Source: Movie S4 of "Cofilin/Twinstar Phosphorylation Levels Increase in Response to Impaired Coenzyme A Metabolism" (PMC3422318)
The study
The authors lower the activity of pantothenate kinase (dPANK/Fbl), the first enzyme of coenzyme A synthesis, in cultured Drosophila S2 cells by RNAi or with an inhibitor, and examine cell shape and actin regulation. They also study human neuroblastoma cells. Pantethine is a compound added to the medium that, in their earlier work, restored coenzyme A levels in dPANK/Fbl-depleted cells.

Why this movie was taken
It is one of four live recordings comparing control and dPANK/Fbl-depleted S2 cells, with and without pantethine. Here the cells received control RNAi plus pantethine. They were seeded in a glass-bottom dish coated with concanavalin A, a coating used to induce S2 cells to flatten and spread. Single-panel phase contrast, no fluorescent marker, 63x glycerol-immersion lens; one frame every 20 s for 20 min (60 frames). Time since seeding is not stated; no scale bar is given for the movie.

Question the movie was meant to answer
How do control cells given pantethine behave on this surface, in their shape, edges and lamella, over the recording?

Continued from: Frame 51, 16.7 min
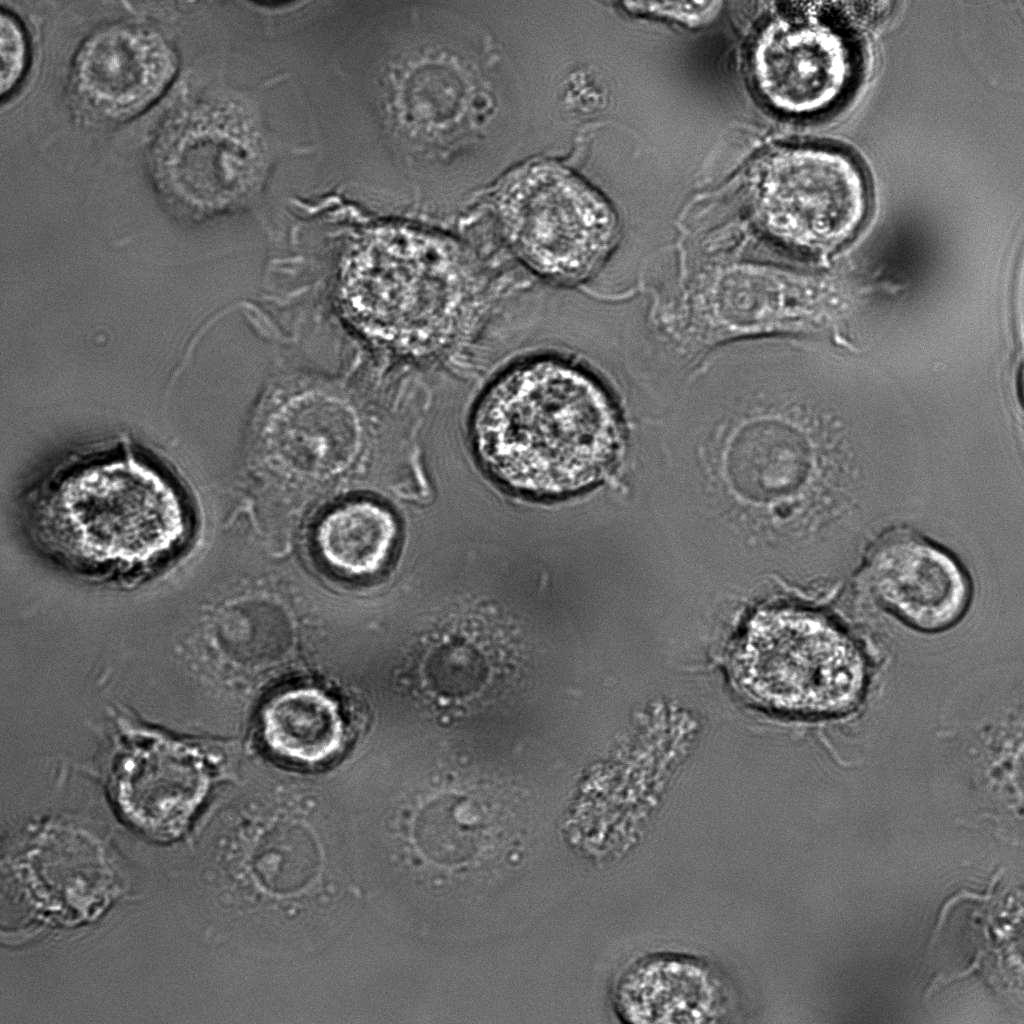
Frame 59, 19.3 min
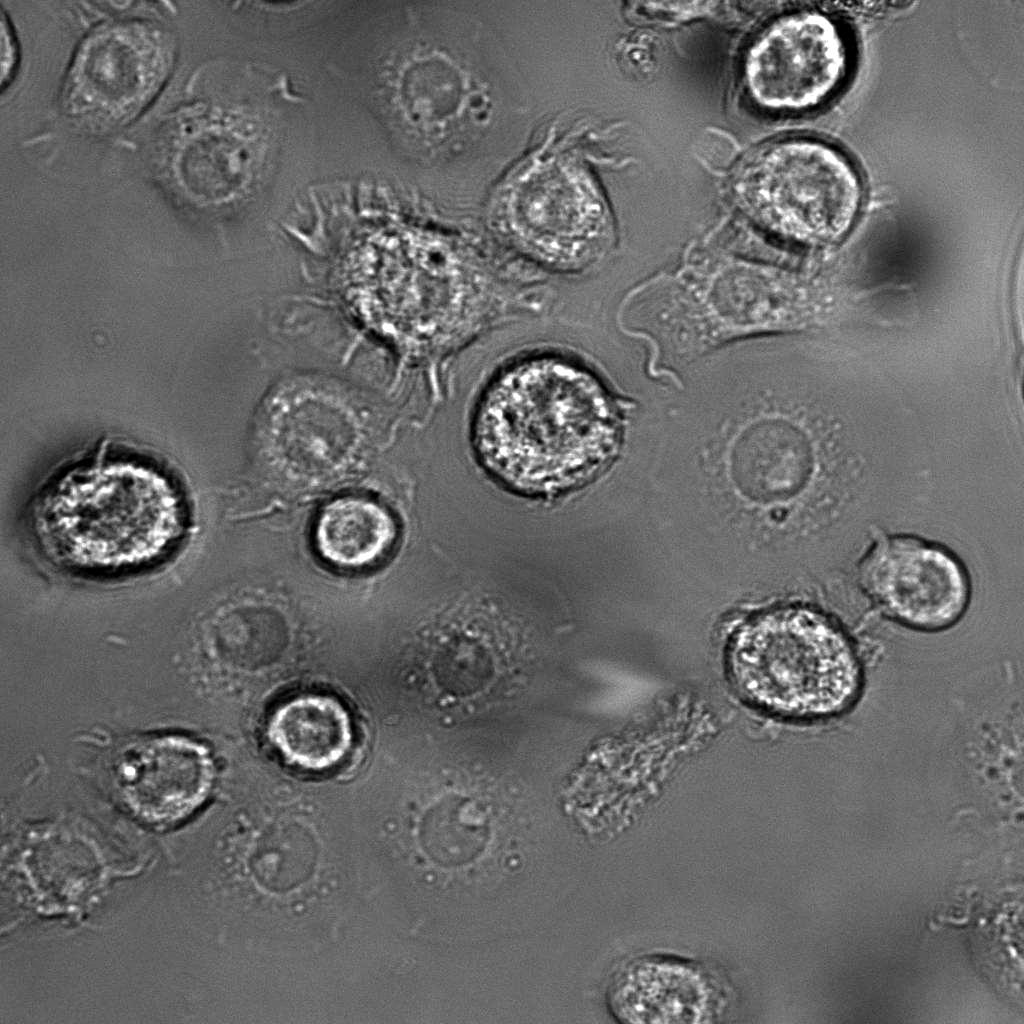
The S2 cells' edges remain as active near the end as at the start, and several advances reverse. The spread cell's upper-left margin, steady until 16.7 min, lifts and crumples into a small hook by 17.7 min, moving inward by most of a nuclear width before it fades. Loss of attachment followed by retrograde flow would explain that, since this is how its other ruffles end. The upper large central cell's thick upper-left fold lasts until 18.3 min; by 19.0 min a fringe of nearly parallel spikes lines its top, while those along its underside grow longer. Filopodia-like bundles probably replace, or are exposed by, collapsing branched-actin folds.

The upper-right round cell pulls in part of its folded lamella but does not regain its full dark rim, so only its edge retreats. The lower-left angular cell and the lower-right cell round up, probably because contraction or retrograde flow outpaces adhesion. Meanwhile the oval cell tapers toward a new tuft of spikes, and its elongated neighbour throws out a long wavy ruffle by 19.3 min. The lower large cell stays tall and the flat cell to its right stays quiet. Control cells given pantethine therefore spread asynchronously and often reversibly, with vigorous edge turnover; isolating pantethine's effect needs the companion movies.

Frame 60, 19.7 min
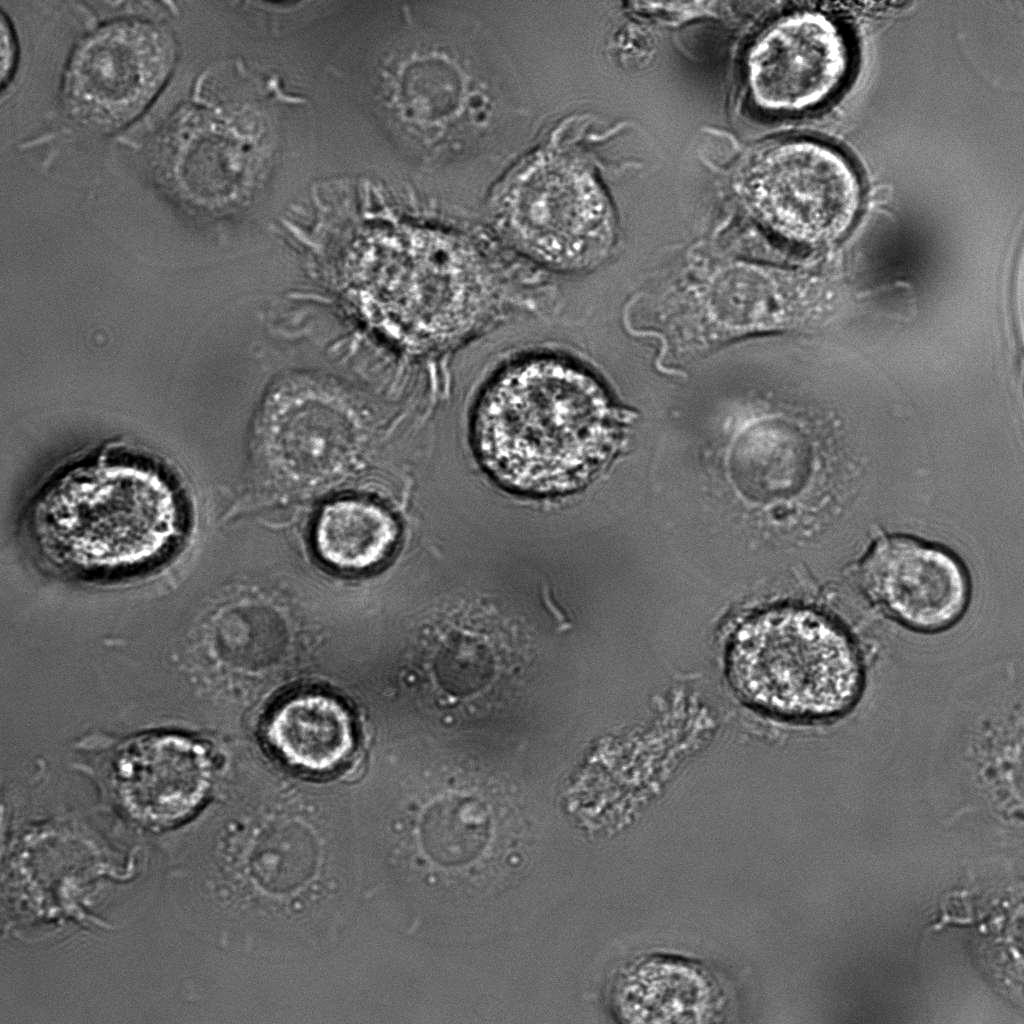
Actin-driven edge turnover remains fast enough to reshape S2 margins within a single 20 s interval. To the right of the flattened cell below centre, a short, slightly bent fold appears where there was only a small fleck. It lies well outside the granule ring, along the same outer line where brief folds have flickered before, so it probably marks the edge of thin lamella that is otherwise invisible, lifted by local assembly or loss of attachment.

The lower large central cell stays tall, but its lone right-hand projection becomes a small tuft and the dark rim there breaks up. This may be the start of one-sided flattening, though earlier spikes on this cell came and went. The elongated cell's long wavy ruffle persists and shifts slightly inward, as retrograde flow would predict, while the upper-left cell's curved fold along its top grows taller. The flat cell at right stays quiet; its brighter nucleus probably reflects out-of-focus material drifting over it.

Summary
S2 cells bound to concanavalin A flatten when actin protrusion and adhesion outpace contraction and retrograde flow, and round up when the balance tips back. These molecular roles come from other work; phase contrast shows only the resulting shapes.

At 0 min the cells were at mixed stages. The upper-left cell threw out loops, folds and spikes by 4.3 min, lost most of its dark rim soon after, ruffled strongly at 7–10 min and lay flat by 11.3. A cell at the right edge went from rounded to flat between about 5 and 8.7 min. The oval cell above centre thinned from about 3 min, was wrapped in folds by 11.3, and tapered to a spike tuft by 19.7. The upper large central cell thinned gradually from about 9 min. Others reversed: the lower-right cell rounded up from about 16 min, and the upper-right round cell pulled in part of the folded lamella on its left.

Left of centre, the spread cell rebuilt its ruffles every few minutes. Between them a smooth margin re-formed at nearly the same distance from the nucleus; each ruffle then swept inward. Several tall cells and fully flat cells barely changed.

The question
Control cells given pantethine attach, spread and ruffle vigorously, but asynchronously and often reversibly. Thin lamellae surround granule-ringed nuclei in flat cells (0.0–19.7 min), recurrent folds show edge turnover (2.0, 4.3, 11.3, 16.7 min), and rows of near-parallel spikes form on the upper large cell while it is still tall (8–10 min) and again late (19.0–19.7 min). Smooth loops occur in two cells and are not required, since the oval cell flattened without one.

The movie answers the descriptive question clearly for folds, spikes and rounded bodies, but only partly for the lamella, whose attached margin is very faint. It shows that pantethine is compatible with spreading and dynamic edges. The untreated control recording shows the same kinds of margin, fold and spike, while depleted cells without pantethine stay round with few projections. With one field each and no counts, a subtle effect of pantethine cannot be excluded, and rescue must be judged from the pantethine-treated depleted cells.

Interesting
1. *Hold-and-sweep ruffling.* In the spread cell, one stretch of margin crept outward at 12.7–15 min, held until 16.7, then travelled inward most of a nuclear width by 19.3. Earlier ruffles followed similar paths. Cycles of attachment and release under steady retrograde flow, or excitable actin assembly, could explain this. Confidence in the motion is high, in the cause moderate. Kymographs of labelled actin, SCAR and adhesion markers would separate them.

2. *Folds giving way to spikes.* The upper large cell's thick fold is replaced by near-parallel spikes between 18.3 and 19.0 min. The change is clear; whether bundles form anew or are exposed is not. Live actin with Ena or fascin markers, and depletion of each, would test this.

3. *Loops that become vacuole-like bodies.* In the lower-left edge cell a thin loop (7.7 min) shrinks, darkens at its centre (9.7) and becomes dark-rimmed ovals (10–11.7); a second loop (11.7) leaves another dark body (13.3–15.0). The upper-left cell does something similar at 1.3–4.7 min. In macrophages, curling ruffles seal into macropinosomes, but closed-looking ones can also collapse back (PMC8355319), so these could be macropinosomes, unsealed cups or retracting blebs. Confidence is high for the sequence, low for uptake. Fluorescent dextran with z-stacks would tell.

